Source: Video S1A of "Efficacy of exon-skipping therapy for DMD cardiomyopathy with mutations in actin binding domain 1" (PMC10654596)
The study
The authors compare cardiomyocytes made from human induced pluripotent stem cells that are wild type or carry one of two deletions in the dystrophin gene DMD, and test antisense exon skipping in them.

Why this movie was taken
It is part of the basic description of the reporter line. It shows a monolayer of wild-type cardiomyocytes on day 50 of differentiation. The cells carry two genetically encoded indicators in the AAVS1 locus: ASAP2s (green, membrane voltage) and R-CaMP1.07 (red, intracellular calcium). Only the green voltage channel is shown, in a single panel; the label "ASAP2s" is printed in the last frame. The paper plots this signal as -(F-F0)/F0, so a drop in green is drawn as an upward voltage change. Monolayers in the study were filmed by fluorescence microscopy at 37°C, at 60 Hz for 12 s per region with 1/3 Hz pacing; whether this clip used those settings, or shows unpaced cells, is not stated. No clock or scale bar is visible in the first or last frame.

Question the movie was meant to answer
Does the green voltage signal of the monolayer change over time, and if so, how, how often and where?

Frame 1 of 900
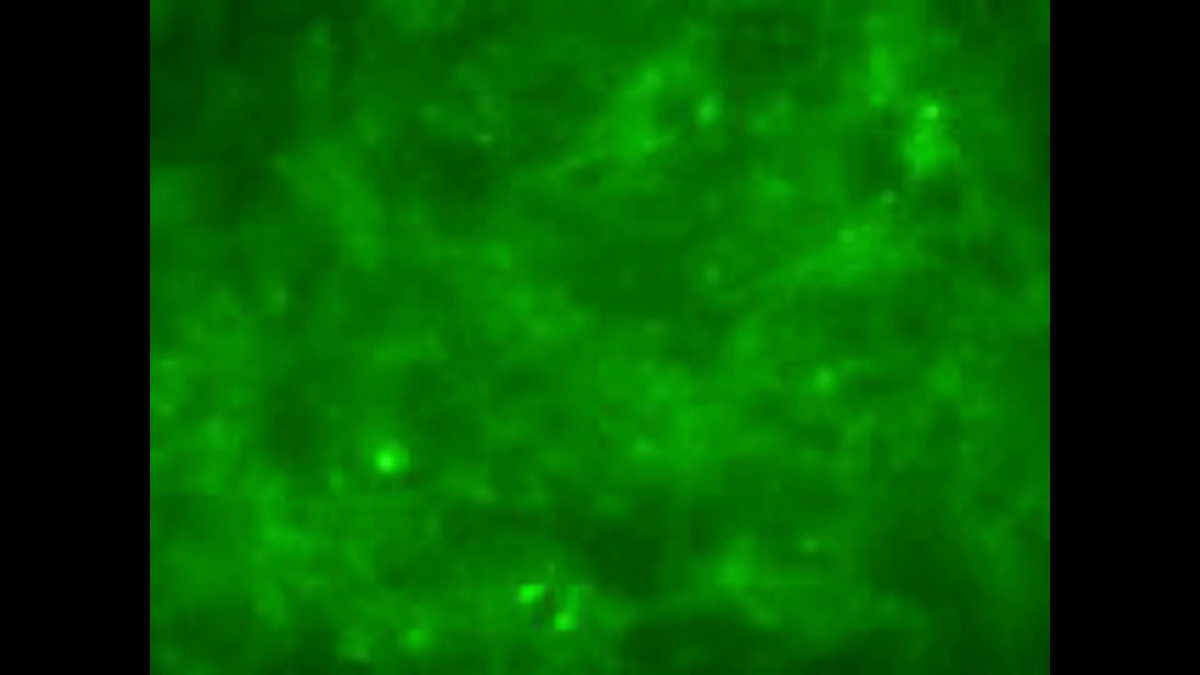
These day-50 wild-type cardiomyocytes form a continuous sheet, and ASAP2s in their membranes reports voltage. ASAP2s is a voltage-sensing domain carrying a permuted GFP: depolarization moves the sensor and dims the GFP, so each action potential should appear as a drop in brightness and repolarization as a recovery. In cardiomyocytes generally, sodium current drives the upstroke, L-type calcium current sustains the plateau and triggers contraction, and potassium currents restore rest. Gap junctions pass the depolarization between neighbours, so a well-coupled monolayer should dim almost together. Many iPSC-derived cardiomyocytes also fire spontaneously, so activity here need not depend on pacing. The movie asks whether this wild-type reporter sheet shows such cycles, how regularly, and whether all regions take part.

In this frame ASAP2s signal spans the whole sheet, with elongated, overlapping brighter patches and no clear cell borders, as expected from membranes stacked in and out of focus. Patchiness probably reflects differences in membrane amount, sensor expression and thickness rather than differences in voltage. The few compact bright spots are probably rounded or dying cells, or sensor accumulated inside cells. The fairly bright sheet is compatible with rest, but one frame cannot establish its membrane potential; the coming changes within each region will.

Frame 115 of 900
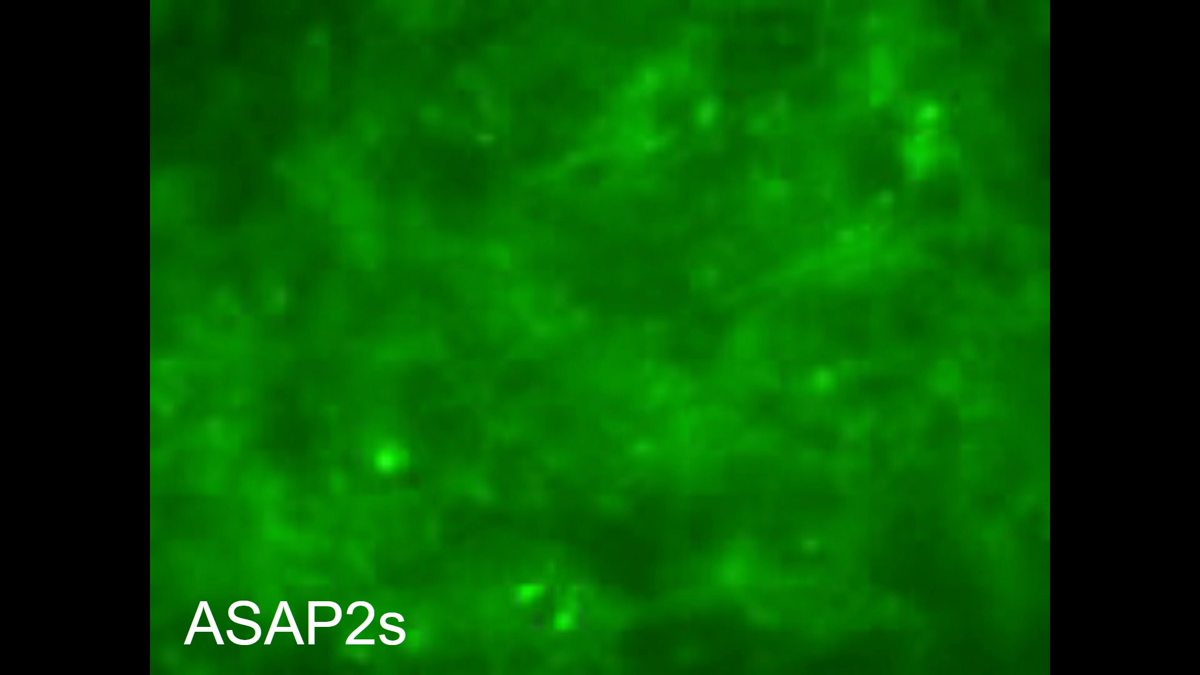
The wild-type sheet fires no action potential over this interval, but it is finishing an earlier beat. From the first frame to about frame 40, bright clumps and patches glide slightly and together settle into the positions they then keep. This is best read as relaxation after a contraction whose action potential came before the clip: myosin lets go as calcium is pumped back into the sarcoplasmic reticulum. ASAP2s is already bright while this happens, so the membrane repolarizes well before the cells relax. Inward-rectifier and other potassium currents probably now hold the cells near rest.

No shared drop and recovery or dark front crosses the monolayer. Brightness does waver by up to 2–3%, with a brief rise near frame 67, but this is a brightening whose pattern does not follow the patches, so it is probably an imaging fluctuation rather than hyperpolarization.

This quiet does not show that the cells are inexcitable. If the clip runs at 60 Hz, the interval lasts about 1.9 s, shorter than the 3 s between beats at 1/3 Hz pacing, but neither setting is confirmed here. Steady brightness also leaves the absolute membrane potential unknown.

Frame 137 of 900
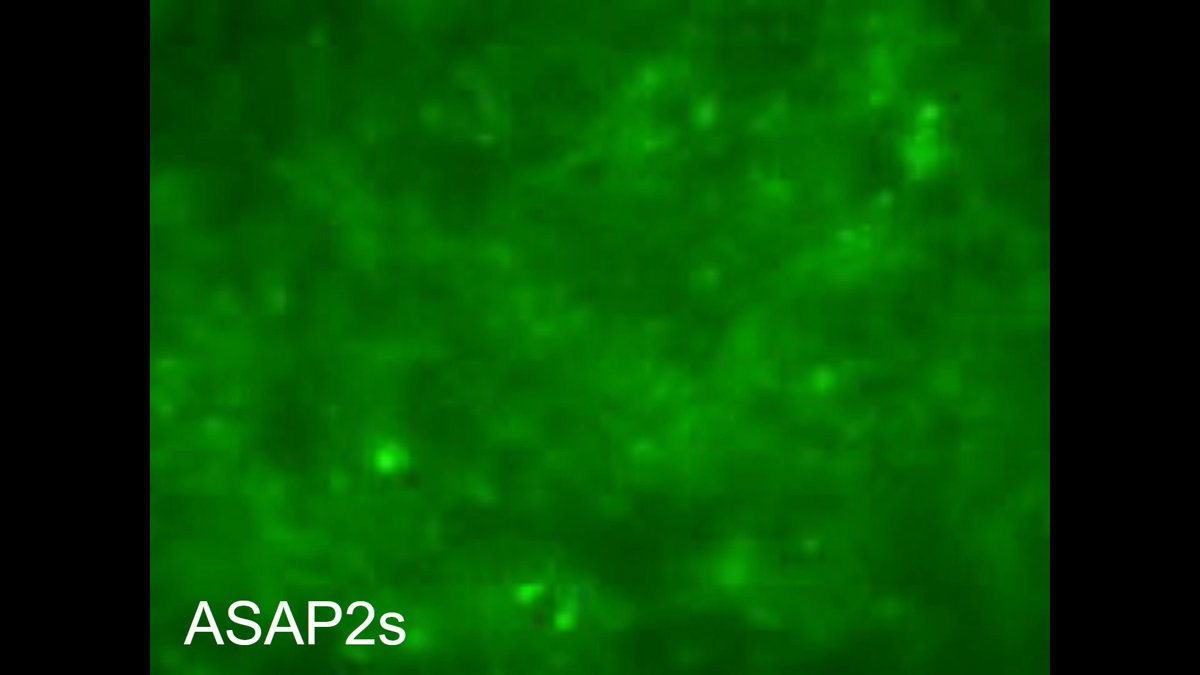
The wild-type sheet now depolarizes, giving the first action potential upstroke in the clip. ASAP2s is at its resting level at frame 133, about half way down at 135 and nearly 90% of the way at 137, a fast onset after a long quiet phase. Sodium channels probably open first and L-type calcium channels then hold the membrane depolarized, though this signal cannot separate the currents. All regions dim together with no visible front, which fits strong gap-junction coupling; a wave crossing the field within a frame would look the same.

The isolated bright spot loses only about 4% of its brightness, against about 10% in the sheet around it. That argues against a simple drop in illumination, and its small loss may come from the sheet lying above or below it. This supports the idea that it is a dead cell or sensor held away from a responsive membrane. The larger bright clumps do dim, nearly as much as their surroundings, so they probably hold live, coupled membrane. The patches barely shift, so contraction is not yet evident; it normally lags the upstroke. Recovery of brightness would confirm a complete action potential, and whether pacing triggered it remains unknown.

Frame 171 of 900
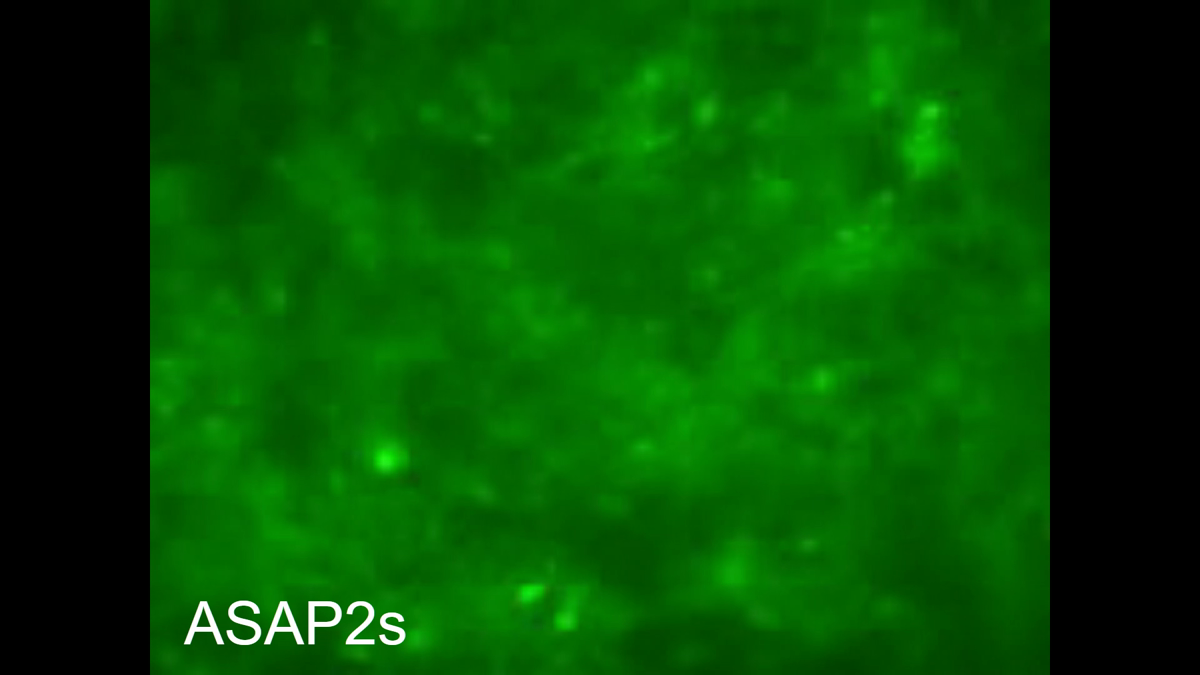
The sheet passes through the plateau of its first action potential and begins to repolarize. ASAP2s is lowest near frames 145–147, about 11% below rest on average, then brightens slowly across the monolayer and has regained a little over a quarter of the drop by frame 171. The plateau therefore slopes rather than staying flat. In cardiomyocytes generally, L-type calcium current offsets outward potassium current during this phase, and repolarization gathers speed as the calcium current inactivates and delayed-rectifier potassium current grows. The same balance is probably at work here, with gap junctions keeping neighbouring cells at similar voltages.

The sheet also contracts. Clumps and patches are drawn in differing directions over about 20 frames, well behind the upstroke, which took about four. Calcium entering through L-type channels and released from the sarcoplasmic reticulum probably drives this shortening, and the lag is what excitation–contraction coupling predicts. If the clip runs at 60 Hz, frames 137 to 171 last about 0.57 s, a plausible plateau for iPSC-derived cardiomyocytes, but that rate is unconfirmed.

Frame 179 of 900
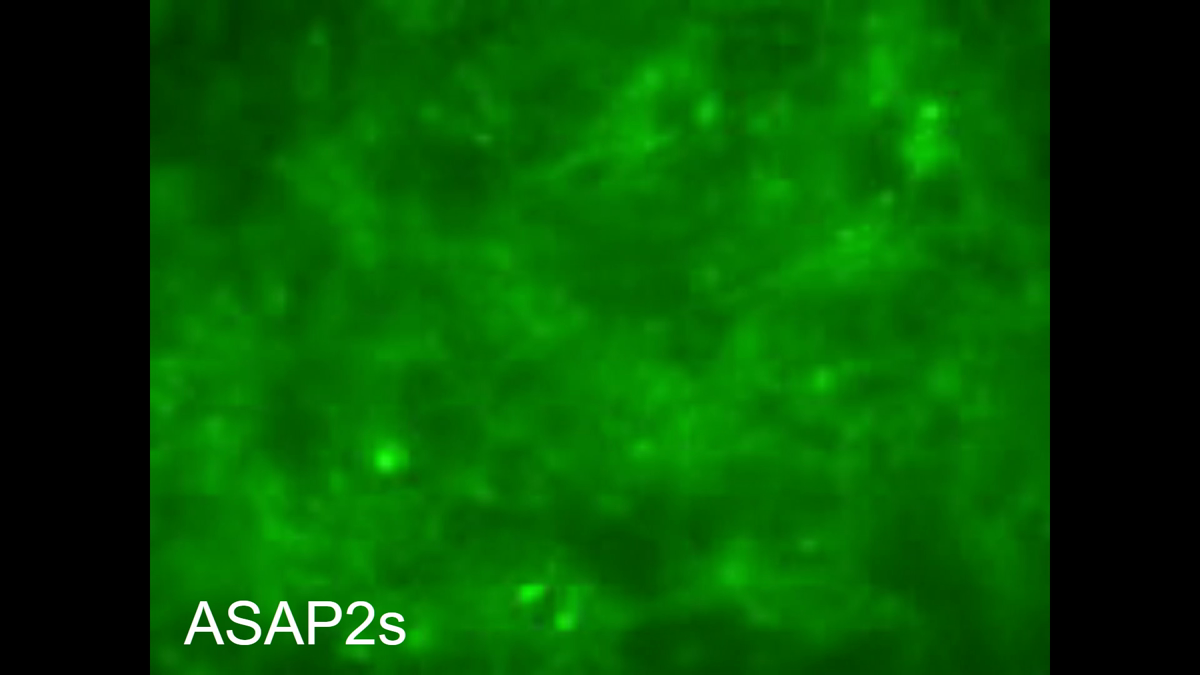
The sheet now goes through the fast phase of repolarization. ASAP2s brightens across the whole monolayer from a little over a quarter recovered at frame 171 to about 90% recovered at 179, most visibly in the elongated patches, while the isolated spot changes little. This recovery rules out a lasting loss of signal, such as bleaching, and confirms the dim phase as one action potential. No region clearly leads, as expected if gap junctions even out voltage between neighbours.

The brightening takes about twice as long as the upstroke. In cardiomyocytes generally, calcium current inactivates as delayed-rectifier potassium currents grow, and inward-rectifier current then helps complete the return to rest; that shift is probably under way here. ASAP2s itself answers repolarization more slowly than depolarization, with fast time constants of about 24 ms against 5 ms at room temperature (PMC5584994), which may stretch the recovery slightly. The cells remain contracted: clumps and patches are still displaced while the voltage is almost back to rest, so the brightening does not come from relaxation. Depolarization lasts about 39 frames at half height.

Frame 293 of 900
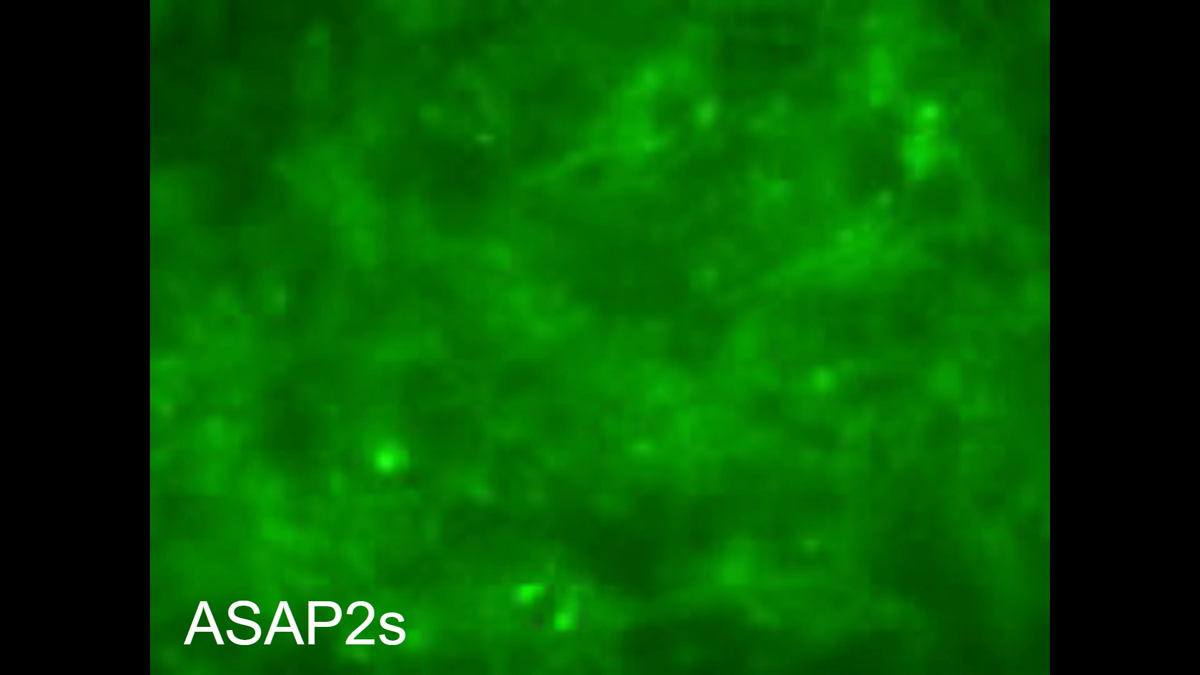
The wild-type sheet completes repolarization first and relaxes only afterwards. ASAP2s regains its pre-beat level by about frame 183, while the clumps and patches stay displaced until roughly frame 215 and slide back by about 240. Contraction thus outlasts the depolarization about twofold. Calcium probably stays raised after the voltage recovers and is then pumped back into the sarcoplasmic reticulum; in other ventricular-like iPSC-derived cardiomyocytes the calcium transient lasts about 2.4 times as long as the action potential (PMC6078349).

Brightness briefly rises slightly above its pre-beat level near frame 189, by about a twentieth of the action potential's swing, then sinks back slowly. This could be a small after-hyperpolarization or slow sensor recovery. No region dims again, so the cells have not fired for over 150 frames since the upstroke; a brief, small afterdepolarization could be missed. Inward-rectifier potassium current probably holds the cells near rest while sodium and calcium channels recover, though the signal gives no absolute voltage. If the clip runs at 60 Hz with 1/3 Hz pacing, both unconfirmed, the next upstroke is due near frame 315.

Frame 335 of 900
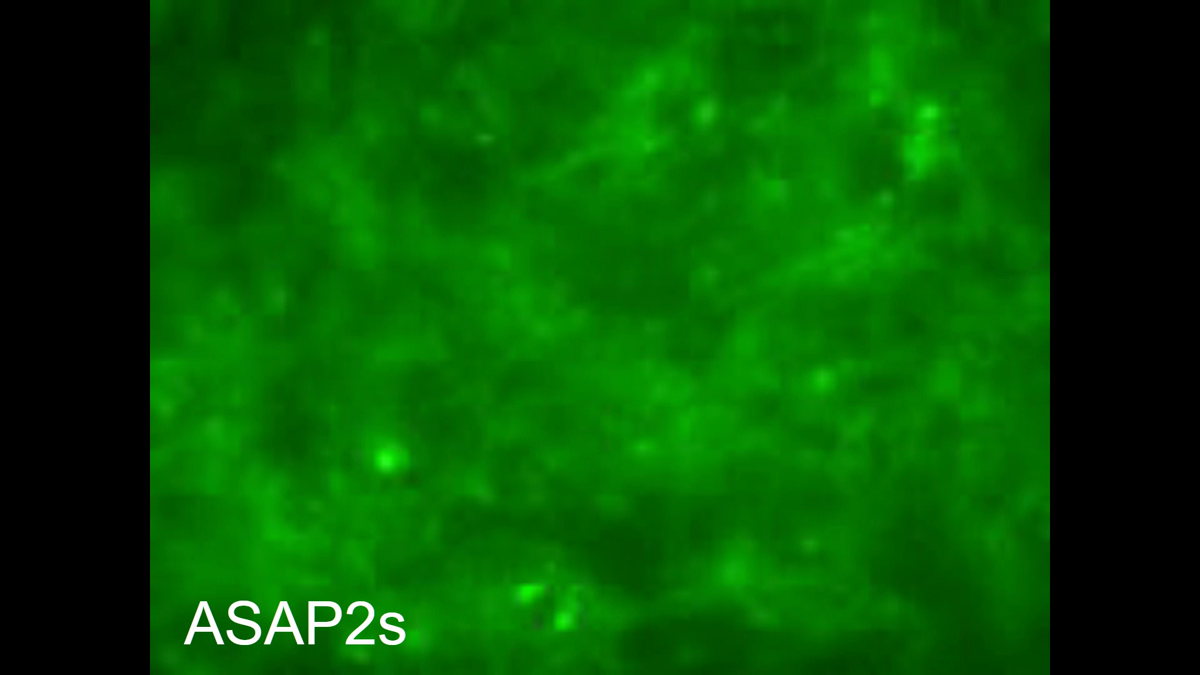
The wild-type sheet stays in the quiet phase, with no second action potential by frame 335. No region dims ahead of the others, so there is no sign of a local pacemaker or an incoming wave, and the patches hold their relaxed positions.

The beat predicted near frame 315 did not appear, and about 200 frames have now passed since the first upstroke. This weakens the combination of 60 Hz frames and captured 1/3 Hz pacing. The clip may be timed differently, a stimulus may have failed to capture, or the cells may be beating spontaneously at a slower rate.

Inward-rectifier potassium current probably still holds the cells near rest, but the rest is not perfectly flat. ASAP2s has sunk by about 0.6% since frame 195, roughly a twentieth of the action potential's swing. Some of this is probably bleaching. The rest could be the slow diastolic depolarization by which spontaneously firing iPSC-derived cardiomyocytes drift toward threshold, or the sensor settling after the beat.

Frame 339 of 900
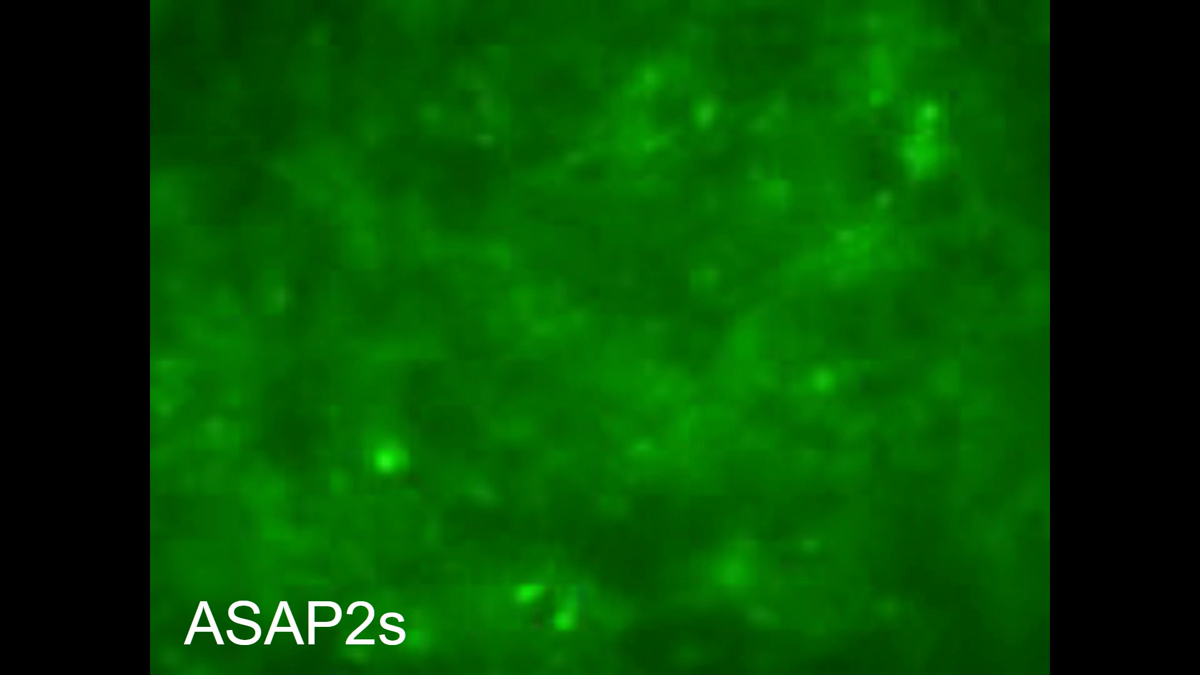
The wild-type sheet fires its second action potential. ASAP2s is still at rest at frame 335, a third of the way down at 337 and nearly 90% down by 339, across the whole monolayer including the elongated patches and the large clumps, so the upstroke again takes only a few frames. The isolated spot stays bright, as in the first beat, which supports membrane depolarization over a fall in illumination. Sodium channels recovered during the long rest probably drive this upstroke, with L-type calcium current following. No region clearly leads, consistent with strong coupling or a wave too fast to resolve.

The two upstrokes are about 202 frames apart. At 60 Hz that would be about 3.4 s, somewhat longer than the 3 s pacing cycle; 1/3 Hz pacing would fit if the clip ran near 67 frames per second, and slow spontaneous beating fits equally well. If the rhythm is regular, the next upstroke should come near frame 540. Contraction is not yet evident, as expected so soon after the upstroke.

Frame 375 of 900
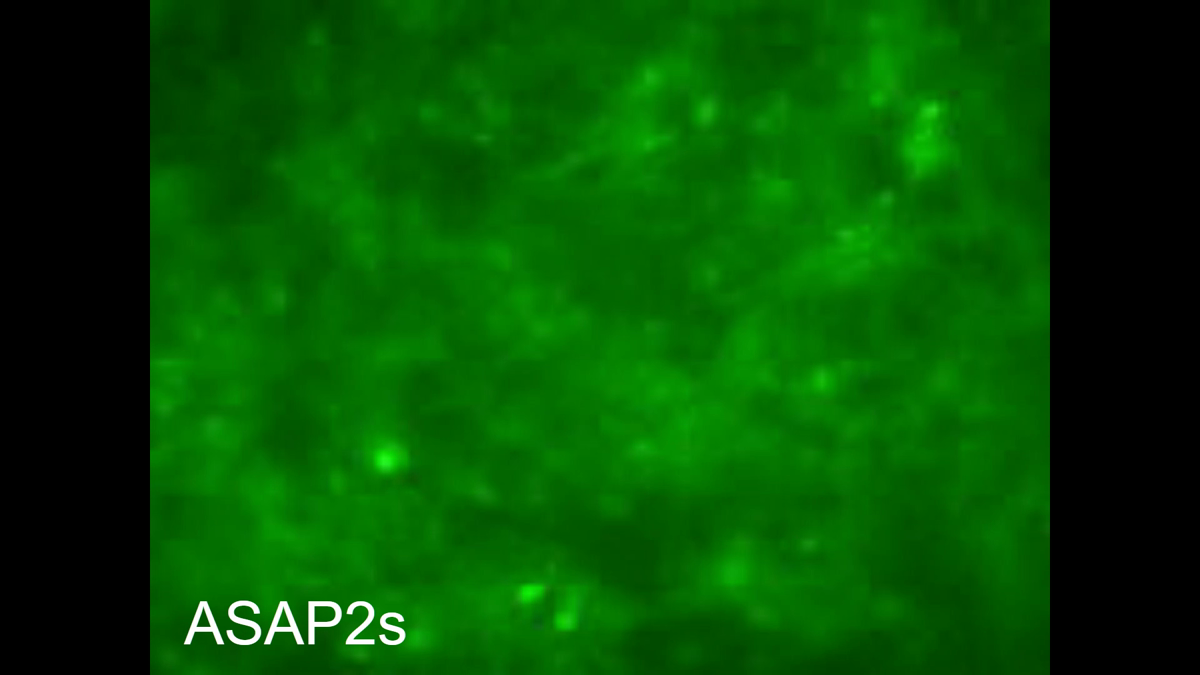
The wild-type sheet passes through its second plateau and is clearly repolarizing by its end. ASAP2s is lowest near frames 345–349, brightens slowly to about one sixth recovered by 369, then faster, reaching about 40% recovered at frame 375. Recovery is about half complete 38 frames after the upstroke, almost exactly as in the first beat, so the sloping plateau repeats. The same slow handover from L-type calcium current to delayed-rectifier potassium current probably sets its length. No region clearly repolarizes first.

The sheet contracts again. Clumps, patches and even the isolated spot shift over about 20 frames and remain displaced at frame 375, by much the same amounts and in the same directions as in the first beat. The nonresponding spot is probably carried passively by its neighbours. That repeat, locked to the upstroke, makes calcium-driven contraction the best reading.

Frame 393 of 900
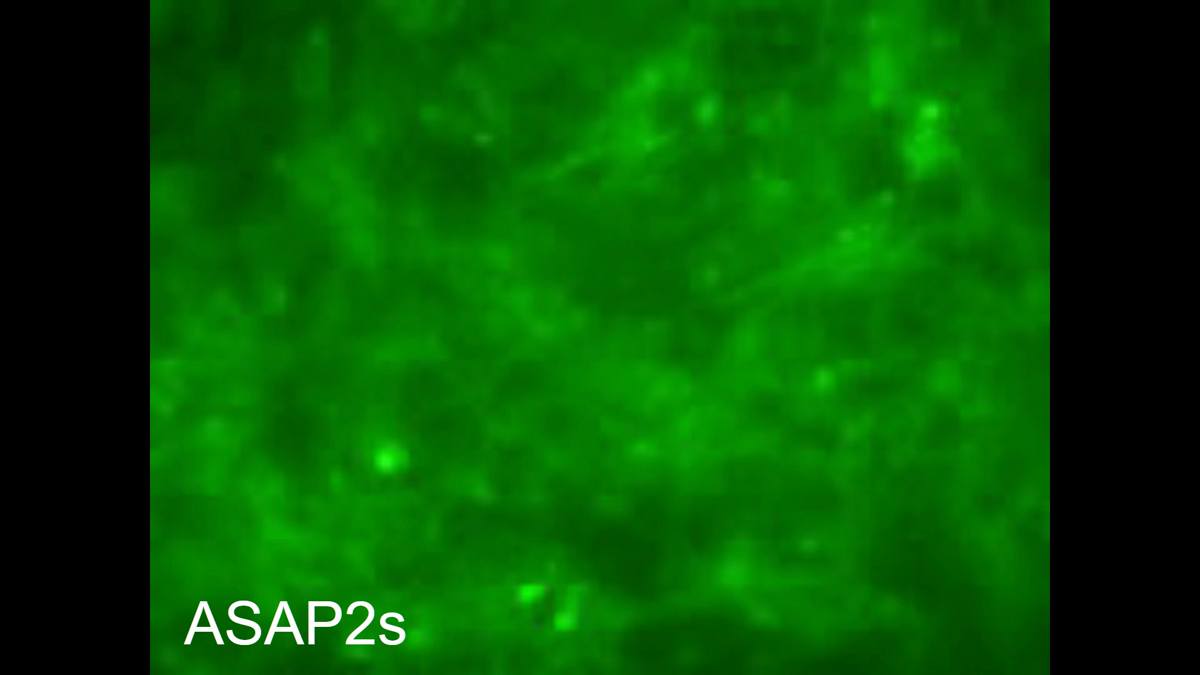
The wild-type sheet completes its second repolarization. ASAP2s brightens across the monolayer from about 40% recovered at frame 375 to its pre-beat level by about 384, then edges very slightly above it near frame 393, as after the first beat. The elongated patches stand out again, while the isolated bright spot barely changes, so a rise in illumination is an unlikely cause. No region clearly recovers first, as expected if gap junctions keep neighbours at similar voltages.

Both beats now show a fast upstroke, depolarization of about 38 frames at half height and a slower recovery. This repeat suggests a reproducible balance between fading L-type calcium current and growing delayed-rectifier potassium current, with inward-rectifier current probably completing the return to rest. At 60 Hz, still unconfirmed, the depolarized phase would last roughly 0.6–0.7 s.

The cells have not relaxed yet: clumps and patches are still displaced at frame 393 although the membrane is back at rest. Raised calcium probably keeps the myofilaments active after the voltage has recovered, as in the first beat.

